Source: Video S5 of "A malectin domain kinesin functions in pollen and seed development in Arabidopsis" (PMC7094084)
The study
The authors examine MDKIN2, a kinesin (microtubule motor protein) with a malectin domain, in Arabidopsis thaliana. They use insertion mutants and fluorescent fusion proteins to ask what it does in development and where it is found in cells.

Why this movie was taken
To follow MDKIN2 in living cells of a developing seed coat around cell division, for comparison with other tissues. The plant carries MDKIN2 fused to GFP under its own promoter (pMDKIN2::MDKIN2-GFP); the exact background of this seed is not stated. Three panels show the same field: A, magenta, autofluorescence from the embryo sac, not a protein marker; B, green, MDKIN2-GFP; C, both merged. The text indicates epifluorescence microscopy. The printed clock, read as h:min:s, runs from about 00:20:10 to about 02:19:51; the frame interval is not stated. Scale bar 25 µm. The picture is dimmed in the last usable frame, in all panels and labels alike.

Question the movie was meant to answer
Where is MDKIN2-GFP in seed coat cells, and does its location or brightness change over time, including around cell division?

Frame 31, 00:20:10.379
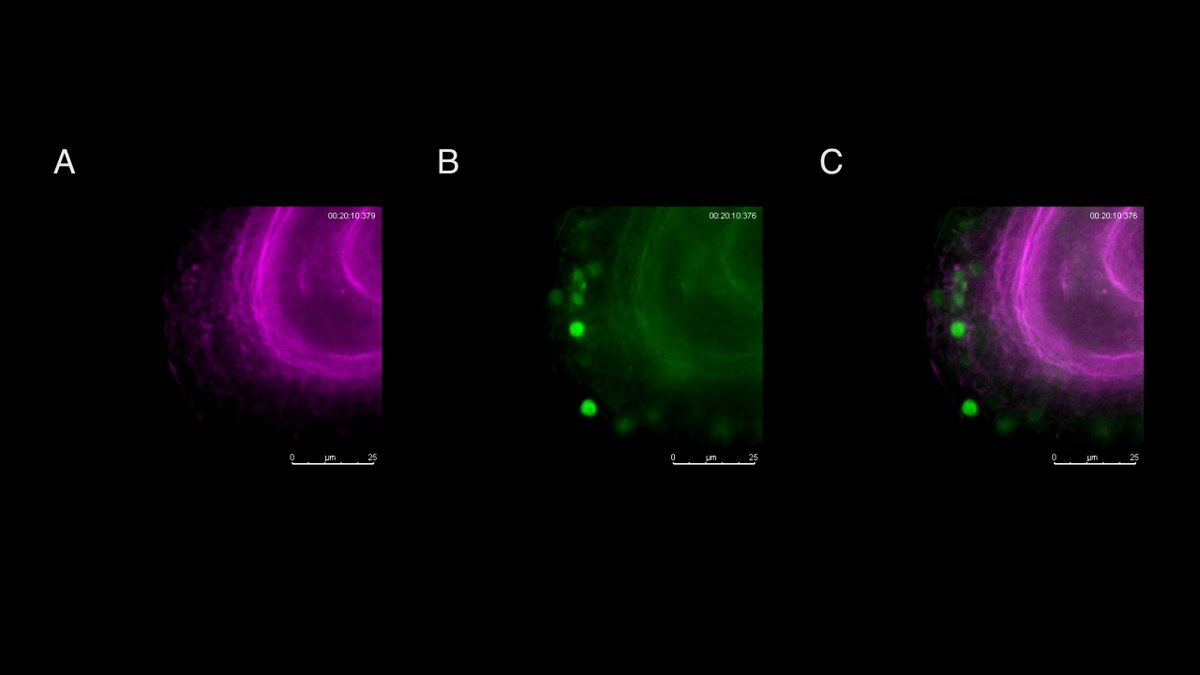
The seed coat develops from the ovule's integuments, maternal cell layers that wrap the embryo sac and, in Arabidopsis generally, grow after fertilisation by cell division and then expansion. Kinesins use ATP to work along microtubules, and many help build the spindle or the phragmoplast, the array that lays down the new wall. MDKIN2 also carries a malectin domain, a fold linked to carbohydrate binding in other proteins. Because its own promoter drives the GFP fusion, the movie can test whether the amount and place of the protein follow the cell cycle.

At this moment MDKIN2-GFP is concentrated in a few peripheral seed coat cells, outside the autofluorescent layers around the embryo sac. It fills compact, round bodies about 4–5 µm across, most simply interphase nuclei, although no DNA marker confirms this. Two are very bright; neighbours, including a tight cluster, are much dimmer. Such patchiness would fit accumulation in cells preparing to divide, but epifluorescence also dims nuclei lying out of focus. Within the cluster, two bodies about 7.5 µm apart have a small, sharp MDKIN2 spot between them, slightly toward the embryo sac. They may be daughter nuclei with the last of a phragmoplast, though a single moment cannot show this. The faint GFP-channel haze over the inner layers matches their autofluorescence, so it is weak evidence for MDKIN2 there. The two bright cells show no spindle- or bar-shaped signal, so they are the ones to follow, together with this pair.

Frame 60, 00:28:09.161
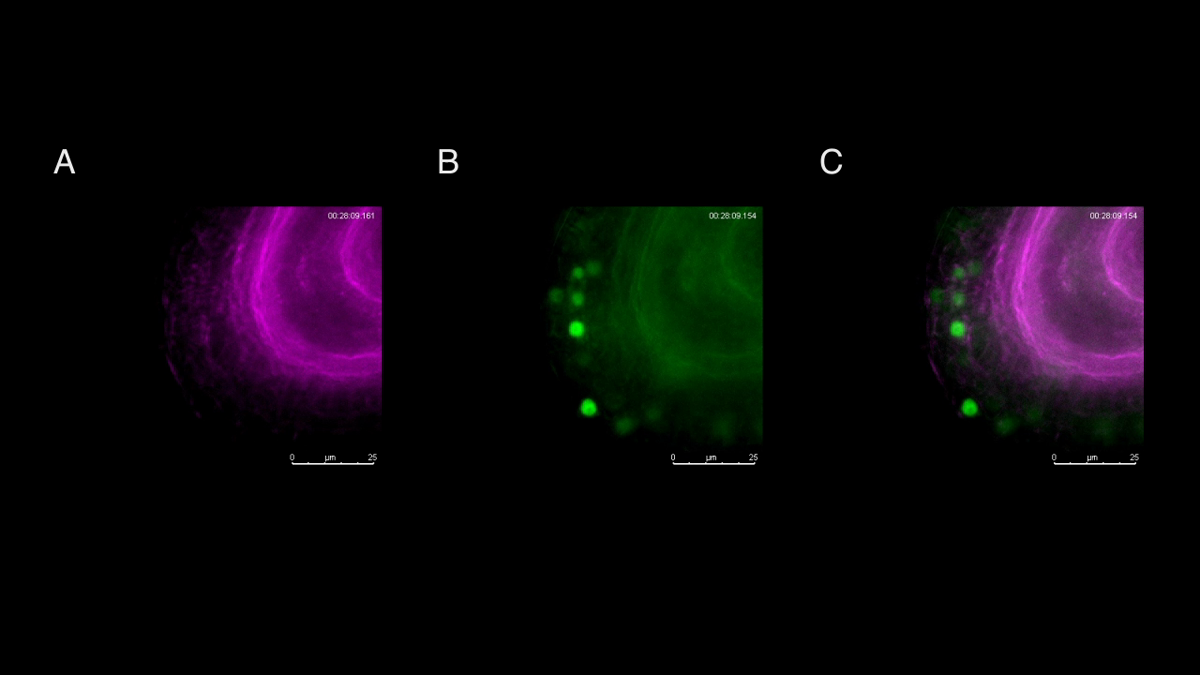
A pair of dim MDKIN2-GFP bodies in the peripheral cluster may be daughter nuclei of a cell finishing division. Earlier a small, sharper GFP spot lay between them, slightly to the embryo-sac side. Eight minutes later it is gone, and the bodies are distinct and about 10% brighter, the upper one rounder, with their centres about 1 µm farther apart (about 8.5 µm). In plant cytokinesis generally, the phragmoplast expands outward and breaks down last where the plate is still joining the parent wall, so an off-centre spot could be its last remnant. The small gain in the two bodies would fit import of MDKIN2 released from it. The evidence is thin: it rests on one eight-minute step without a DNA marker, and a moving plastid could also explain the loss. A general focus shift is less likely, because the autofluorescent layers stay equally sharp.

The two brightest presumed nuclei keep their shape, place and brightness, so MDKIN2 is stably held there on this timescale, with no sign yet of entry into mitosis.

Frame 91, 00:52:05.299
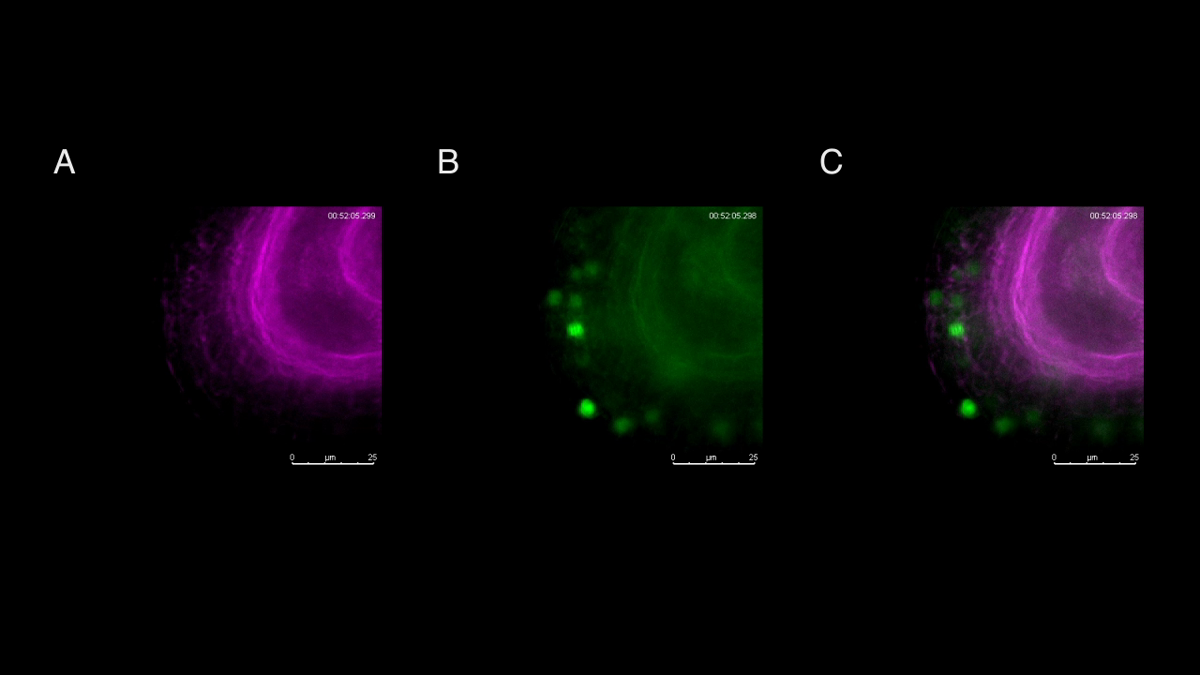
One of the two bright cells, the one beside the cluster, has probably entered mitosis, and MDKIN2-GFP appears to have moved from its nucleus onto microtubules. By 36 min the sharp round body had swollen from about 4.5 to 5.5 µm, with weaker, uneven signal, as expected if the nuclear envelope had opened. The total signal in the cell barely changed, so the protein spread out and was not lost. By 44 min MDKIN2 had condensed again into a bright core with a faint surround, and now it shows parallel streaks along the row of nuclei. These look like a spindle or early phragmoplast, but without a DNA or microtubule marker I cannot say which. This orientation would probably place both daughters in the same layer.

The other bright nucleus keeps its form, so the shift is cell-specific. The presumed daughter pair has fallen to roughly half its peak, while dim nuclei on the outer side of the cluster and farther along the layer have gained signal. Opposite changes in one field argue against general bleaching, so MDKIN2 may be lost after division while it builds up in other interphase nuclei. A local shift of the pair out of focus remains possible.

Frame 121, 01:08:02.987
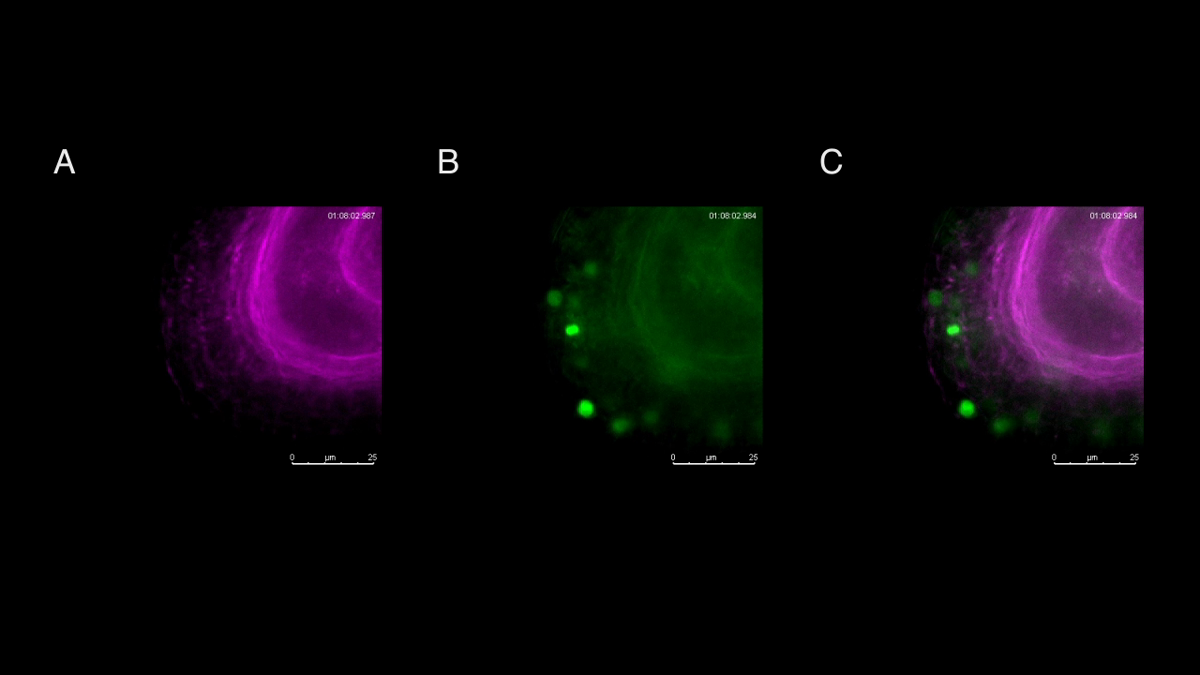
The dividing cell has probably passed from spindle to early cytokinesis, with MDKIN2-GFP gathering at the middle of the microtubule array. Until about 1:00 it still filled a rounded, faintly streaked body roughly 4.5 µm across. By 1:08 this had become a bright, compact bar about 4 µm long and 3 µm thick, lying across the former streaks. That order makes the streaks more likely a spindle and the bar its midzone or a young phragmoplast, where a new wall would form. In this study's companion recording of dividing petal cells, where centromeres are marked, MDKIN2 lies between the two separated centromere sets, which supports the midzone reading. Here there is no DNA marker, so protein on aligned chromosomes is not strictly excluded, and separated daughter nuclei are not visible. A kinesin could concentrate at the midzone by moving toward overlapping plus ends or by binding midzone partners; the movie cannot distinguish these.

The other bright nucleus remains round and intense, so the change is still specific to the dividing cell. The presumed daughter pair has almost vanished, whereas neighbours beside it have brightened without changing width. A tissue-wide focus drift would not do that, so loss of MDKIN2 after that division is the better reading, although the pair alone could have left focus.

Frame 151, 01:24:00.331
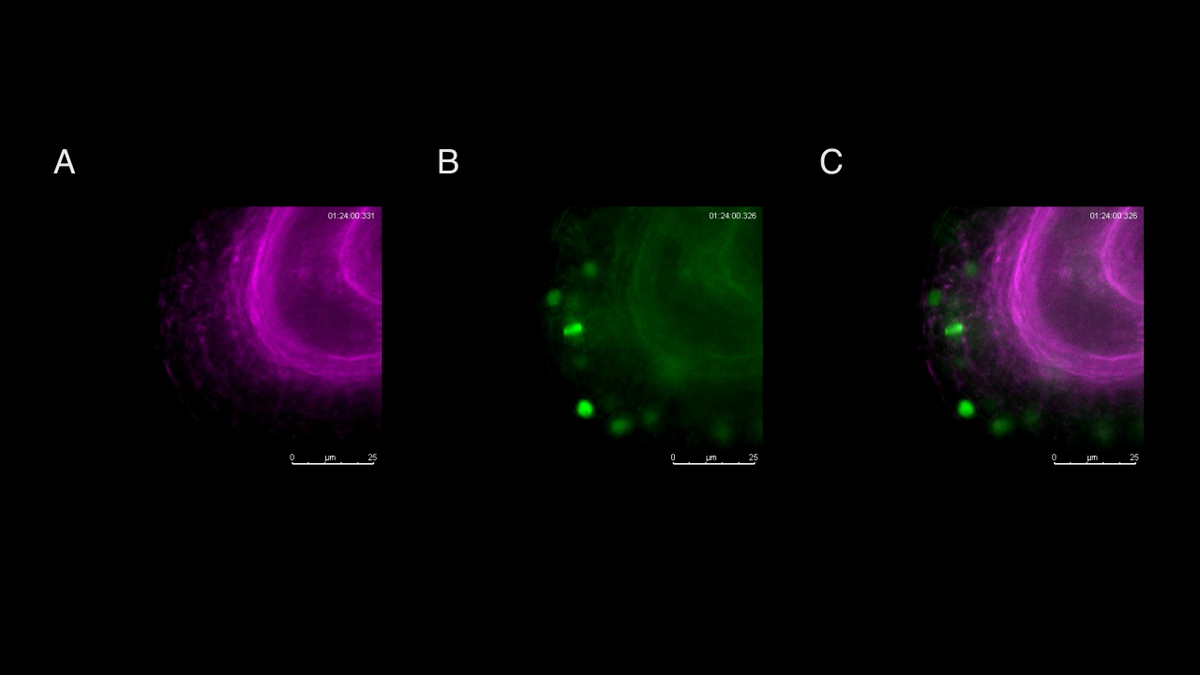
The dividing cell is now most likely in cytokinesis, with MDKIN2-GFP riding the midzone of an expanding phragmoplast. Its bar lengthened from about 4 to 5.5–6 µm, mostly in the first eight minutes, while staying about 3 µm thick. Sideways growth fits a phragmoplast widening toward the parent walls better than chromosomes on a metaphase plate, so that alternative is now weaker.

By 1:24 MDKIN2 is unevenly spread along the bar: the end toward the embryo sac is clearly brightest, and the outer end is only slightly brighter than the stretch just inside it. In plants generally, phragmoplast microtubules polymerise at the leading edge and depolymerise in the central zone as the plate forms [PMC6747500], so MDKIN2 may be following them outward, with more on one side. The outer-end contrast is slight. The bar runs roughly from the seed surface toward the embryo sac, which would place a new wall between daughters in the same layer. A faint haze flanks the bar, but I cannot resolve daughter nuclei in it.

The other bright nucleus stays round and nuclear in pattern, so MDKIN2 relocation remains tied to this cell's division. Its core has reached the top of the display range, so small gains there would be hidden.

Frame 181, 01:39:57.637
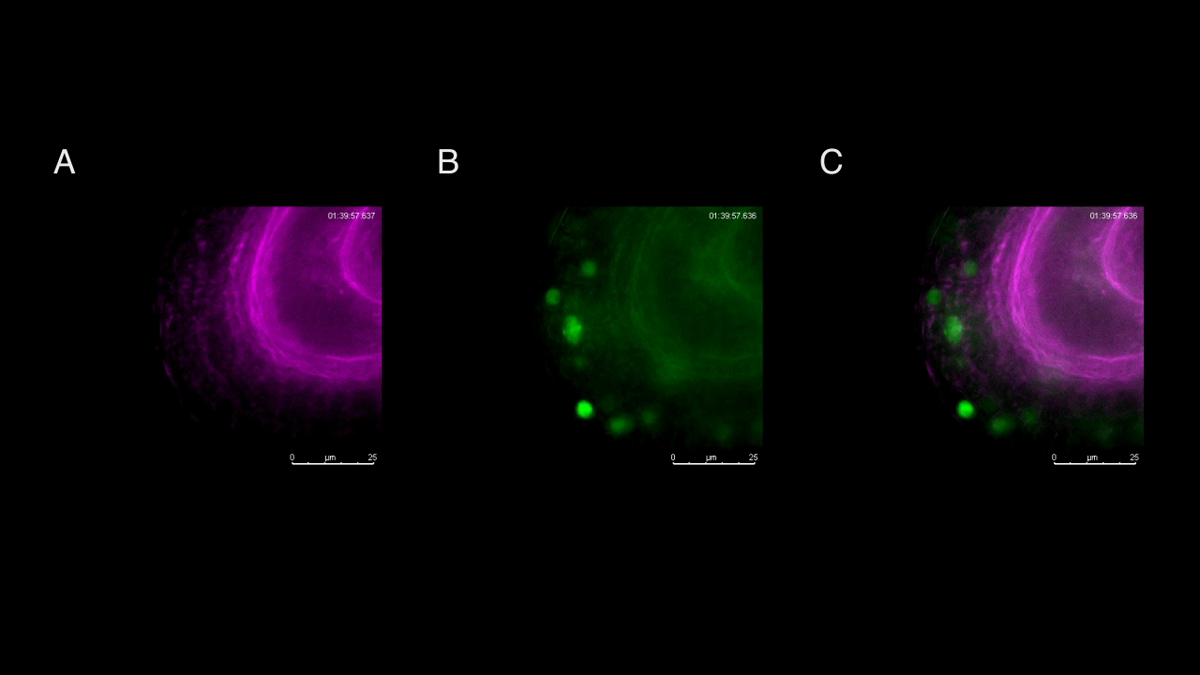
The dividing cell is probably finishing cytokinesis, with MDKIN2-GFP leaving the midzone and reappearing in the two re-forming daughter nuclei. By 1:32 the bar kept its length and both ends stood out, but clearer MDKIN2 signal had appeared on both sides. Eight minutes later the bar is breaking up: its middle merges into a body about 7 µm long and 5 µm wide with two poorly separated lobes, while bright remnants persist at its two edges, the stronger one toward the embryo sac. Loss from the middle before the edges fits a phragmoplast finishing last at the parent walls. The edge remnant also resembles the spot seen at the start between the earlier presumed daughter pair, which strengthens the case that those two were daughters.

The flanking signal rose while the bar persisted, as expected if nuclear import resumed before the phragmoplast was fully dismantled. Both import of existing protein and new synthesis could contribute. The lobes lie along the row of nuclei, supporting daughters in the same layer. Chromosomes on a metaphase plate now fit poorly, but MDKIN2 spreading into cytoplasm or along residual microtubules remains possible until the lobes round up and separate.

The other bright nucleus still keeps its round, nuclear pattern.

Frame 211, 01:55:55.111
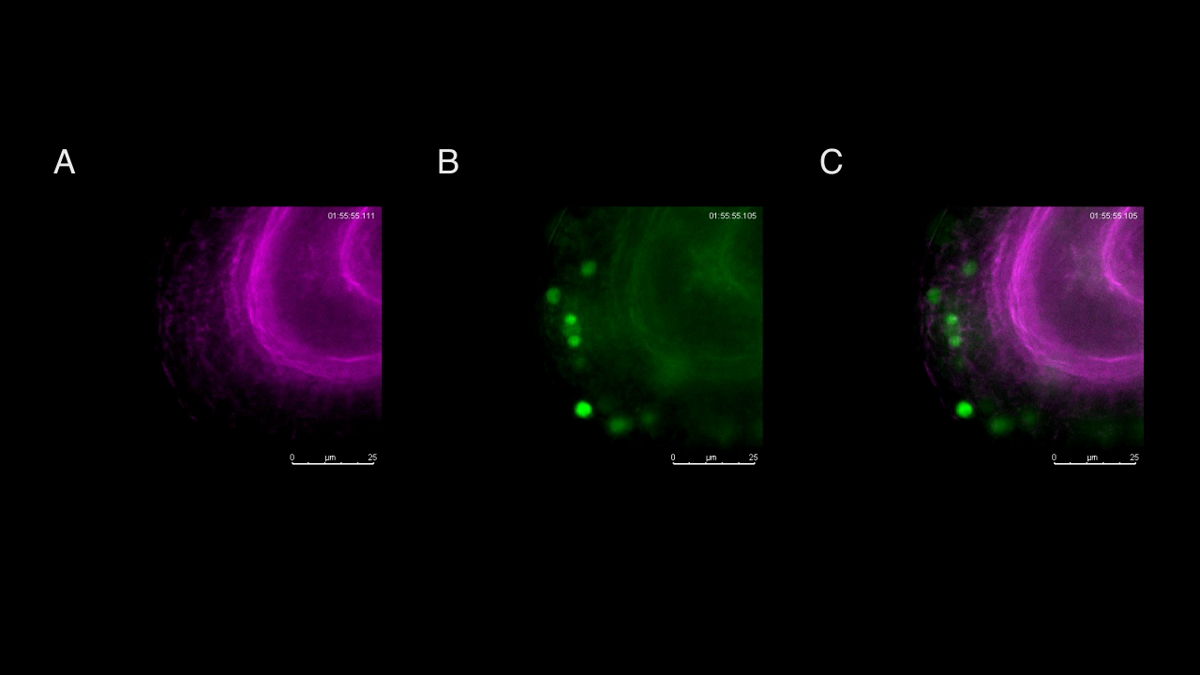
The dividing cell has probably completed nuclear reassembly, and MDKIN2-GFP is now concentrated in two daughter nuclei. By 1:47 the two lobes were clear but still joined by signal between them, and the bar's last remnants had all but vanished. By 1:55 the lobes had become compact, round bodies about 3 µm across, with centres roughly 6.5 µm apart. A haze at about 40% of their peak still lies between them, so a good part of the MDKIN2 has yet to enter the nuclei or leave the cytoplasm. The total signal over the cell is close to, or slightly above, that before division, so the protein was mostly redistributed between nucleus, division apparatus and daughters, with no sign of net loss. Bodies sharpening as the gap drains fit nuclear import of MDKIN2 released from the phragmoplast, making residual microtubules a poor explanation for the lobes. The bodies are smaller than the mother's nucleus of about 4.5 µm, as expected for freshly re-formed nuclei.

The pair lies along the row of nuclei, so the division probably added a cell within the layer; the new wall itself is not visible. From the first swelling at 36 min, the sequence took about 80 minutes. The other bright nucleus has kept its nuclear pattern. Whether these daughters now dim will test the idea that MDKIN2 is lost after division.

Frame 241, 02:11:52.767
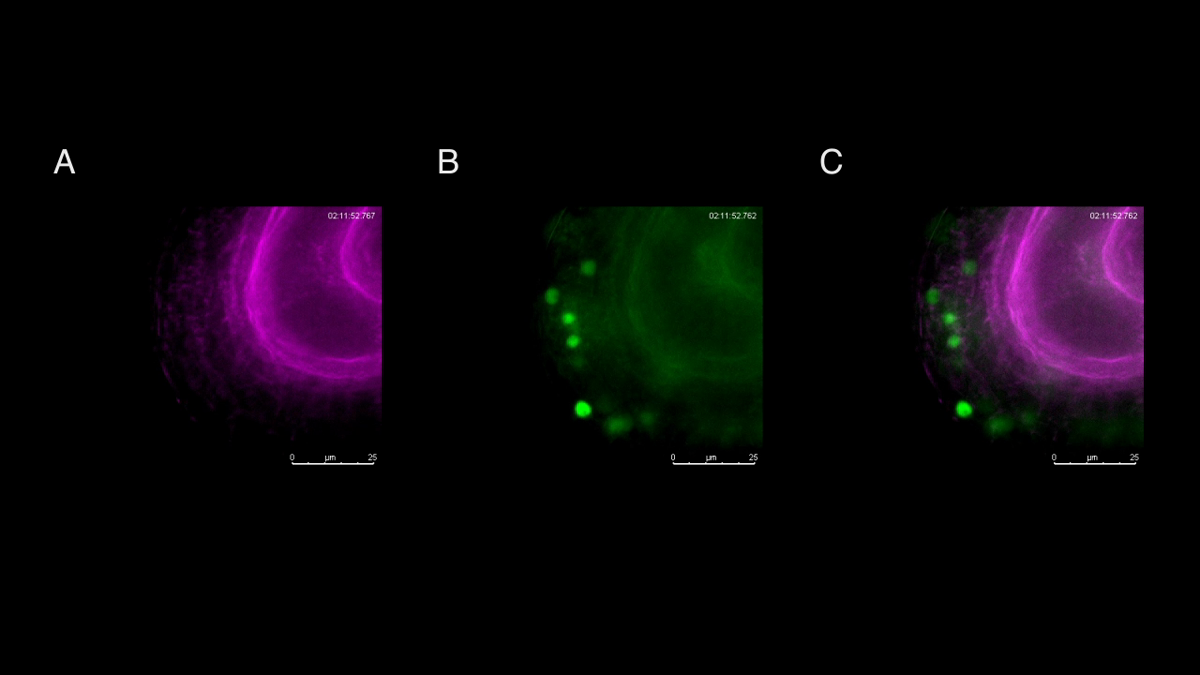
The two daughter cells appear to be settling into interphase, with MDKIN2-GFP kept in their nuclei rather than quickly lost. Over these 16 minutes the nuclear cores become slightly brighter (about 5–15%) and perhaps a little larger (about 3.2–3.4 µm), while the MDKIN2 haze between them drops by about a third. With the cell's total nearly constant, that fits the last of the protein being imported as the nuclei re-form. Their centres have moved from about 6.5 to 7 µm apart, probably as each nucleus repositions within its new cell, though the shift is small.

The daughters weaken my idea that MDKIN2 is always lost soon after division: about 24–32 minutes after the last midzone signal they have not dimmed, whereas the earlier presumed pair had fallen to about half at that stage. Later loss remains possible, and the earlier pair may have drifted out of focus.

Other interphase nuclei tell a different story. The dim neighbours on the outer and far sides of the old cluster have gained roughly 75% since the first frames while the autofluorescence stayed level, so MDKIN2 is probably still accumulating in non-dividing cells. The undivided bright nucleus has stayed round and has brightened at least slightly, so strong nuclear MDKIN2 alone does not predict imminent mitosis on this timescale.

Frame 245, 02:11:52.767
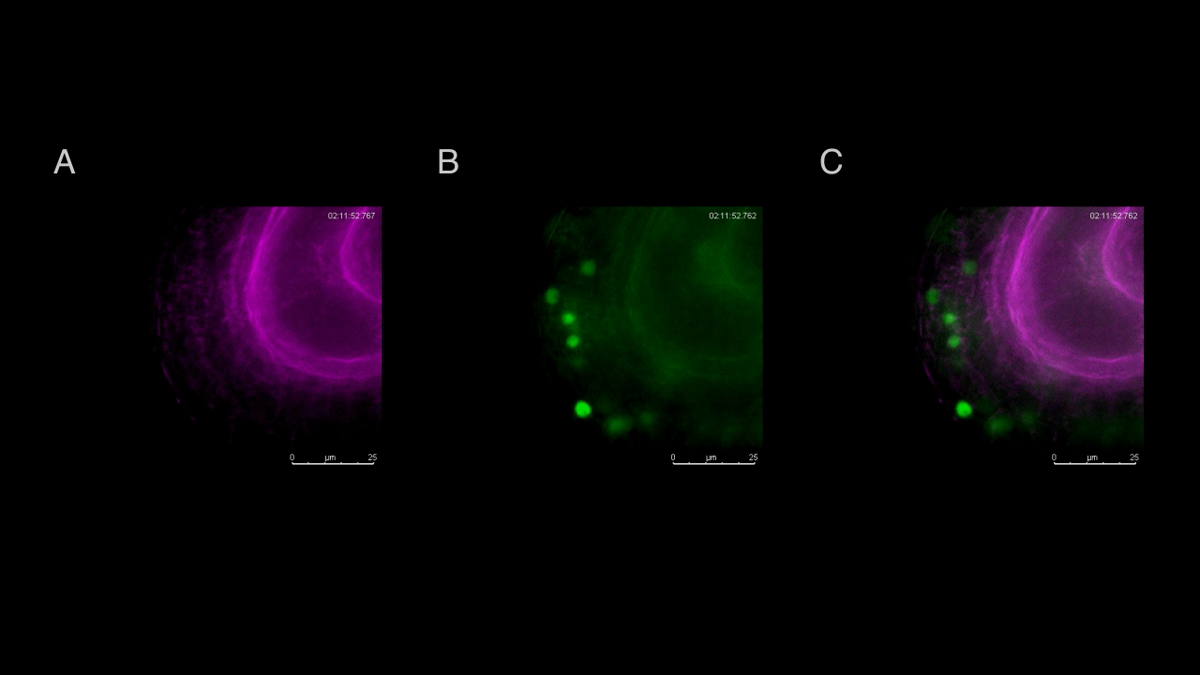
The seed coat shows no new behaviour here, because the printed clock still reads 02:11:52: this is the same moment, held on screen. MDKIN2-GFP remains in the two daughter nuclei, in the undivided bright nucleus and in their dimmer neighbours, all with unchanged shape and spacing. Any slight loss of brightness affects the lettering as well, so it is a fade of the picture and not MDKIN2 degradation or bleaching.

The held moment therefore adds no time to the test of whether the daughters lose MDKIN2. They are still known to keep it for only about 24–32 minutes after the last midzone signal, and slower loss later in interphase remains open.

